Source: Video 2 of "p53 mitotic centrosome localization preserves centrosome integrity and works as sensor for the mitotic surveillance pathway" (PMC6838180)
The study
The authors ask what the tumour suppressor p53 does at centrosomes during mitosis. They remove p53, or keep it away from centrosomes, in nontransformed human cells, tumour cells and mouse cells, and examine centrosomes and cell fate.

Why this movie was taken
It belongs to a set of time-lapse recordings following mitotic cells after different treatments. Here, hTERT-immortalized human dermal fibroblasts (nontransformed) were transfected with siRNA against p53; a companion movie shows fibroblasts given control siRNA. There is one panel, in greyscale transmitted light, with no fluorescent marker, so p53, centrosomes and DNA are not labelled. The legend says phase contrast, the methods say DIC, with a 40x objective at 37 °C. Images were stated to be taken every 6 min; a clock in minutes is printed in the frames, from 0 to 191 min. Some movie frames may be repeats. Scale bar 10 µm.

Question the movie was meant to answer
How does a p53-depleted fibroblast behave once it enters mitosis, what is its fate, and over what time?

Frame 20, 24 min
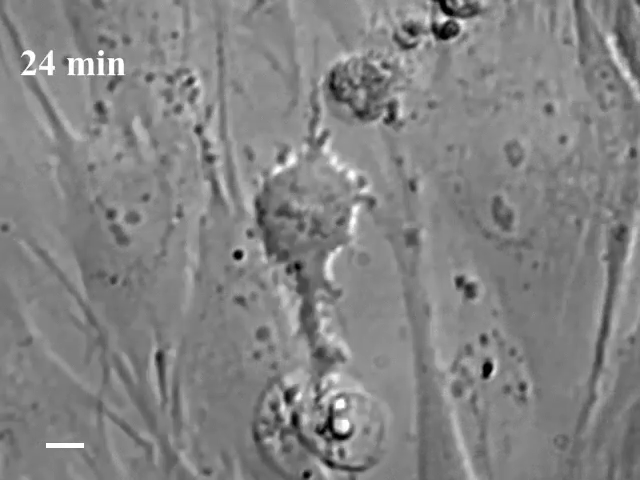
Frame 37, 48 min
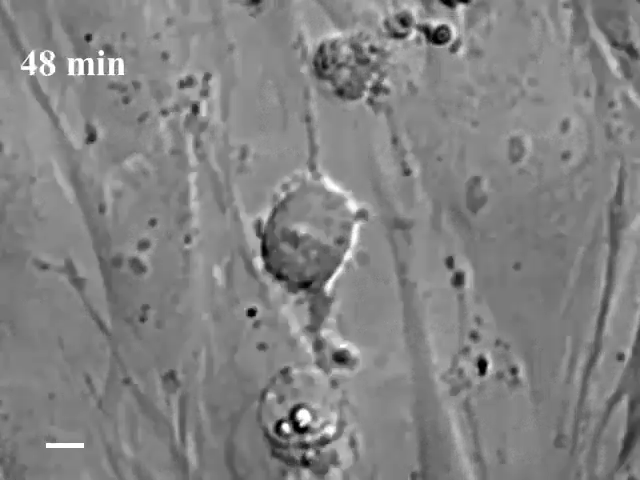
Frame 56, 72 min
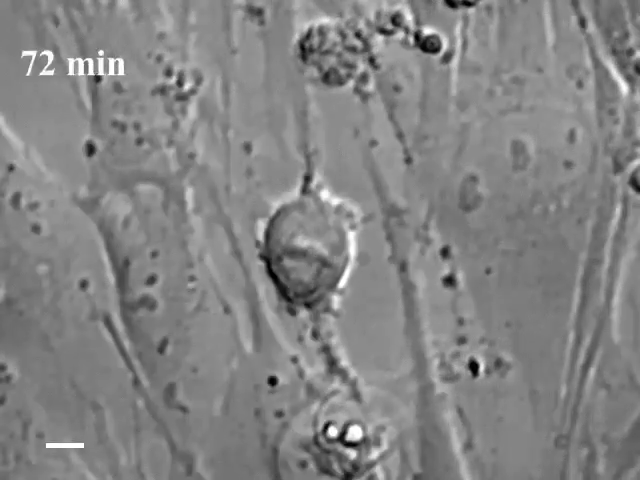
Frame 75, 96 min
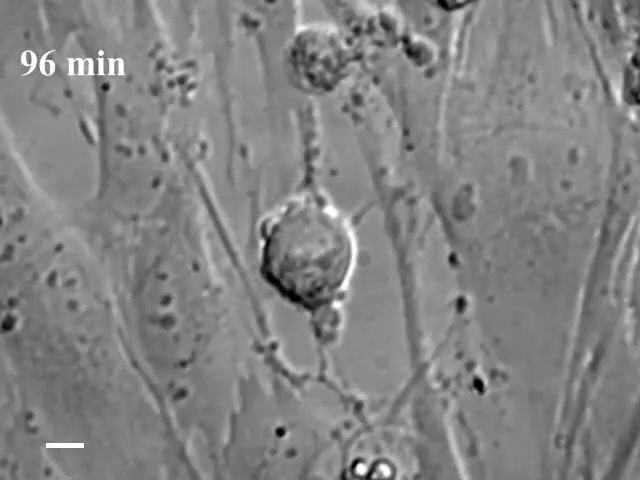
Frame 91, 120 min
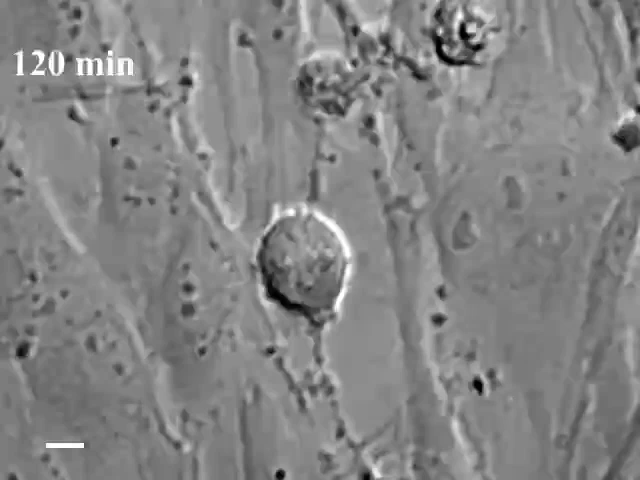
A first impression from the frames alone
Death comes only about 130 min after rounding, early for a death driven purely by long mitotic arrest. Seen: rounding starts about 12 min, the cell stays a ~24 µm sphere to 138 min, collapses by 144 min and fragments by 150-162 min, with no furrow or respreading. Established: cells held in mitosis by spindle drugs usually survive for many hours, and slow MCL1 loss is the standard death timer. p53 normally promotes death or arrest after mitotic trouble, so rapid death with p53 depleted runs against expectation. Inference: the cell may have entered mitosis already primed to die, or the mitotic defect itself (failed poles, catastrophic chromosome damage, loss of a local p53 function) may signal death faster than a passive timer. Only one cell was seen, and its mitotic stage is inferred.

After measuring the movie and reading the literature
Dividing cell without p53 dies within two hours
One human fibroblast depleted of p53 rounded up, appeared to line up its chromosomes for about 40 minutes, and broke apart without dividing about two hours after rounding; the paper itself reports this cell and plots this timing.

What could not be tested comes first: there is no DNA, caspase or MCL1 marker, no rescue, and only one p53-depleted fibroblast movie. The cause of death is therefore open.

The reader's timing is right for this one cell. It begins to retract at 12 min, is largely round by 24 min, stays about 25 µm across to 138 min, collapses by 144 min and is fragments by 150-162 min, with no furrow or respreading. Repeated frames do not matter: 33 distinct time points carry a readable clock.

The reader was too cautious about stage. A transverse band, most likely the metaphase plate, is visible from roughly 40 to 90 min. A band score peaks at 4.8 at 78 min and is 1.2-1.8 at 7 of 7 time points from 102 to 138 min; in the control movie it is 1.3 before alignment and 2.4-3.6 after. The score is not specific: it dips to 2.2 at 66 min and reads 2.6 in the collapsed cell. A faint line remains at 132 min. So the band faded before death, but true plate loss is not shown.

Elsewhere, the control fibroblast divides, and a p53-depleted U2OS cell furrows, fails and survives. Of two fibroblast movies with p53 kept off centrosomes, one featured cell breaks up about 78 min after rounding, but the other lasts over six hours.

The paper already reports the finding. This cell is Fig. 5a, the legend says about two hours, and Fig. 5c plots deaths between about 15 and 235 min. By eye, roughly 10 of about 27 fall at or below 55 min, when control cells are reaching anaphase. The authors suggest delay is at least partly responsible. That may hold for long bars, including this cell, which was delayed about threefold. It cannot explain the short ones, unless those were interphase cells rounding as they died.

Against the literature two hours is quick: RKO cells in taxol died at 10.2 h, 3.5 h without MCL1; normal fibroblasts are held for hours and mostly slip. Cohesion fatigue is slower and not promptly lethal. These are other cells and drugs, so the contrast is suggestive only. General ill health remains possible: several other bodies in this field are dead or dying, although control deaths are only 1-2%.

The observation stands, the interpretation is partly supported, and the result is in the source. What is left is one unremarked feature of the paper's own plot.

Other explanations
1) Delay-driven death (authors: 'at least in part'). For: in Fig. 5c every bar beyond about 130 min is a death, and this cell is a delayed one. Against: short black bars. About 0.3 for this cell.
2) General ill health or transfection toxicity. For: at least three other lumpy, refractile or dying bodies in this field, one appearing after about 102 min. Against: death from mitosis is only about 1-2% in control siRNA; CRISPR reproduced centrosome fragmentation, but no CRISPR death time-lapse is shown. About 0.25 as main contributor.
3) Short bars in Fig. 5c are interphase cells rounding as they die. Not testable from the plot. Does not apply to this cell, which shows a band. About 0.3 for the shortest bars.
4) Cohesion fatigue. Against: scattering takes 164 min in HeLa and 362 min in RPE1, and scattered cells live 10-25 h more. About 0.1 as the cause of death.
5) Plate tilting, slippage or early death changes at 96-138 min instead of plate loss. For: faint line at 132 min, concentric texture at 138 min. About 0.45 for the fading of the band.
6) Never mitotic: under 0.03. 7) Frame or clock artefact: under 0.03.

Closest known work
PMC6838180 (source, opened) is nearest: same cell, same timing, population plot; it stresses delay. Left as new: only the reading that some plotted deaths show no delay. PMC4868679 (opened): taxol death in mitosis averages 10.2 h, 3.5 h with MCL1 RNAi, RKO cyclin B1 mutant cells; same fate, other cells and drug, slower. PMC9520339 (opened): normal human fibroblasts under spindle drugs, hours of arrest, 60-80% slip; blocking BCL-2-family proteins sensitises to death in mitosis, a precedent for priming; p53 not removed. PMC3149067 (opened): plate scattering after long metaphase, much slower, not promptly lethal. PMC4423218 (opened): NOXA-MCL1-BIM sets lifespan in arrest, tumour cells. PMC5701047 (opened): untreated p53-null HCT116 divide normally; p53 protects centrosome separation under PLK1 inhibition. PMC5573351, PMC3208627 (search openings only): p53 at centrosomes, multipolar mitosis.

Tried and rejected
First segmentation (texture threshold) failed on both movies and was discarded; seeded watershed replaced it, imperfect at frames 27 and 81 and including halo in some others. Cohesion fatigue as cause of death rejected on published times. 'Never mitotic' rejected by the band. Video 4 tested as a repeat and does not repeat. My earlier wording that the plate was lost is narrowed, because of the faint line at 132 min and the non-specific score. Fig. 5c was not digitised; counts are by eye. Searches found no other paper showing rapid mitotic death after p53 loss in normal cells, which is not proof of absence.

